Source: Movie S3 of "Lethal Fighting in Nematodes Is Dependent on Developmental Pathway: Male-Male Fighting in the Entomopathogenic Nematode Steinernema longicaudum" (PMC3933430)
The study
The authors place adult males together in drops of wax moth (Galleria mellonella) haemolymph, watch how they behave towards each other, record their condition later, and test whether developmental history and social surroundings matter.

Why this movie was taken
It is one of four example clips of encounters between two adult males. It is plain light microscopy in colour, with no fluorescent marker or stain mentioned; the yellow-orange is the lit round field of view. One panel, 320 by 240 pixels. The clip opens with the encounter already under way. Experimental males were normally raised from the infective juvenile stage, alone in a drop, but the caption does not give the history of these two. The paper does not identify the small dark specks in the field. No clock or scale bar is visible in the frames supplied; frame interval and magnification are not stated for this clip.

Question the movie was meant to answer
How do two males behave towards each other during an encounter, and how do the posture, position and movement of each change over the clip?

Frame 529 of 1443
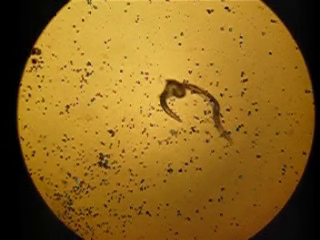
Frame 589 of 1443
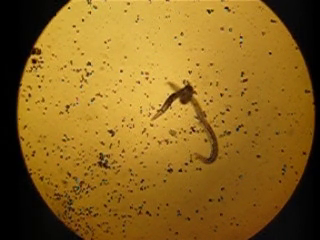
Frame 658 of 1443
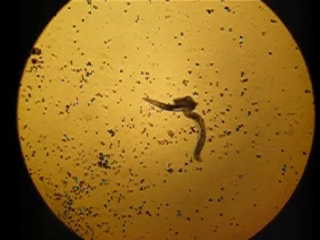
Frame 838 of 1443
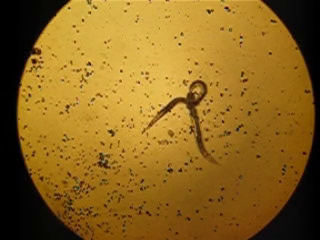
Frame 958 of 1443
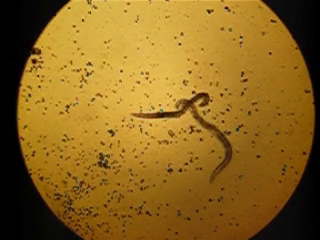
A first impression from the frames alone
The first grip reverses: the male held at the start ends up curled around his opponent, and the swap may happen before the first coil opens. Seen: until about 618 a short end of the later swimmer projects through the other male's compact coil. By 700 the coil is an open-centred ring with a dark core at its base. By 838-865 the core lies at or outside the rim while the ring is still nearly closed. By 906-958 the core resolves as the swimmer's own curl across the opponent's body. Inference: only a short hind end needed to come free, so he may have withdrawn his tail from a still-closed ring around 618-700, during the S-bend and roll near 658, and gripped back. The ring opening at 874-916 would then follow his escape rather than cause it. The background does not describe a counter-grip. The alternative is that both tails were interlocked from the start.

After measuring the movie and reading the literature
Gripped male worm turns the tables, as published
In one filmed fight, a male worm held by a rival's tail coil ends up coiled around that rival, who is left nearly still; the paper's own caption already describes this as a successful counterattack.

Two male Steinernema longicaudum are locked by their tails when the clip opens. In frames 1-25 the left male's tail forms a tight coil around the right male, whose short hind end sticks out beyond it. By 880-990 the arrangement is the opposite: the right male's tail is curled over the left male's body, and the curl stays with him as he pulls away at 1000-1012. The reversal is real in this one encounter, 1 of the paper's 4 movies.

What could not be shown comes first among the caveats. No automatic trace separates the bodies at the crossing. Both measurements of ring closure failed, one of them in frames where a gap is plain to the eye. Spicules are not visible, so the means by which either male was weakened is untested.

Two details of the first reading need correcting. The swap was not the right male's first grip: from about 52, clearest at 58-76, a loop of his tail lies around the captor's coil. The males then return to a one-sided hold, with his tip free at 340-358 and 433-616. And the coil becomes an open-centred ring by 622, not 700. Part of that change is perspective, as the coil turns from edge-on to face-on.

Did he escape a closed ring? A close-up of 700-907 argues against being sure. His curl moves from inside the ring's base (700-766) to its left side (772-802), then lies between the captor's tail tip and body (808-844), and is beside the ring from about 850. His own curl fills the place where a gap would be, so the ring may already have been an open hook. I put the reader's order at about 30%.

The left male's front end falls from 23-32 in motion score at 541-630 to about 5 after 961 and 2.6 at the end. But he had already slowed by 631-700 and moved again at 841-901, and the right male also slowed, to 4-5, before recovering. The scores mix activity with displacement, so they do not prove that the second grip caused the stillness.

None of S1, S2 and S4 shows the full reversal; in S4 tails entangle but the first victim loses.

The paper already says the main things. Its caption, 'Successful counterattack', gives the first grip, the entanglement, the hold by the left worm, the change at around 40 seconds, the feeble victim and the departing victor; its text says counterattack can bring release and paralysis. Only the order of exit and opening is unreported, and it remains unresolved. Low interest.

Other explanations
1. Tails interlocked throughout, no swap: about 7%. For: swimmer's loop at 58-76. Against: free, mostly straight tip at 1-25, 340-358 and 433-616. Partly true in that an earlier interlock came and went.

2. The dark core is the left male's own coil: about 3%. Against: continuous with the swimmer at 880-990 and leaves with him.

3. The left male loosened first and the swimmer slipped out of an open hook: about 55% for the causal order. For: open-centred ring from 622-640, left male already slower at 631-700, exit between tip and body. Against: he still moves at 841-901.

4. Perspective: the coil turns from edge-on (616) to face-on (622), so a straight tail can look like a dark core. Probably true for part of 619-700, so withdrawal cannot be dated there. It does not explain the separate curl at 880-990.

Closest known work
PMC3933430 (source; the only paper opened): same clip and same sequence of coil, entanglement, hold by the left male, reversal and feeble victim. All that is left is the order of tail exit and ring opening, which is unresolved here. PMC5605659 and PMC11765674 (Anastatus wasps, not opened, search results only): lethal male combat in insects, no tail grip. Six searches gave no other report of a grip reversal in nematodes.

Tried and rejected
Enclosed bright area at three thresholds as a clock of ring opening: breaks with faint gaps, tilt and a static speck. Rim-gap scan: non-monotonic, reads 0 degrees at 871-898 where a gap is visible, so it failed on a case that can be seen and is not counted for either side. Background-subtracted masks did not separate the two bodies at the crossing, so no automatic midline trace; identity rests on frame-by-frame viewing. A zigzag mark inside the ring at 766-850 keeps its place near x 196, y 94 and is taken as debris, not an organ. Frame rate could not be read from the files.

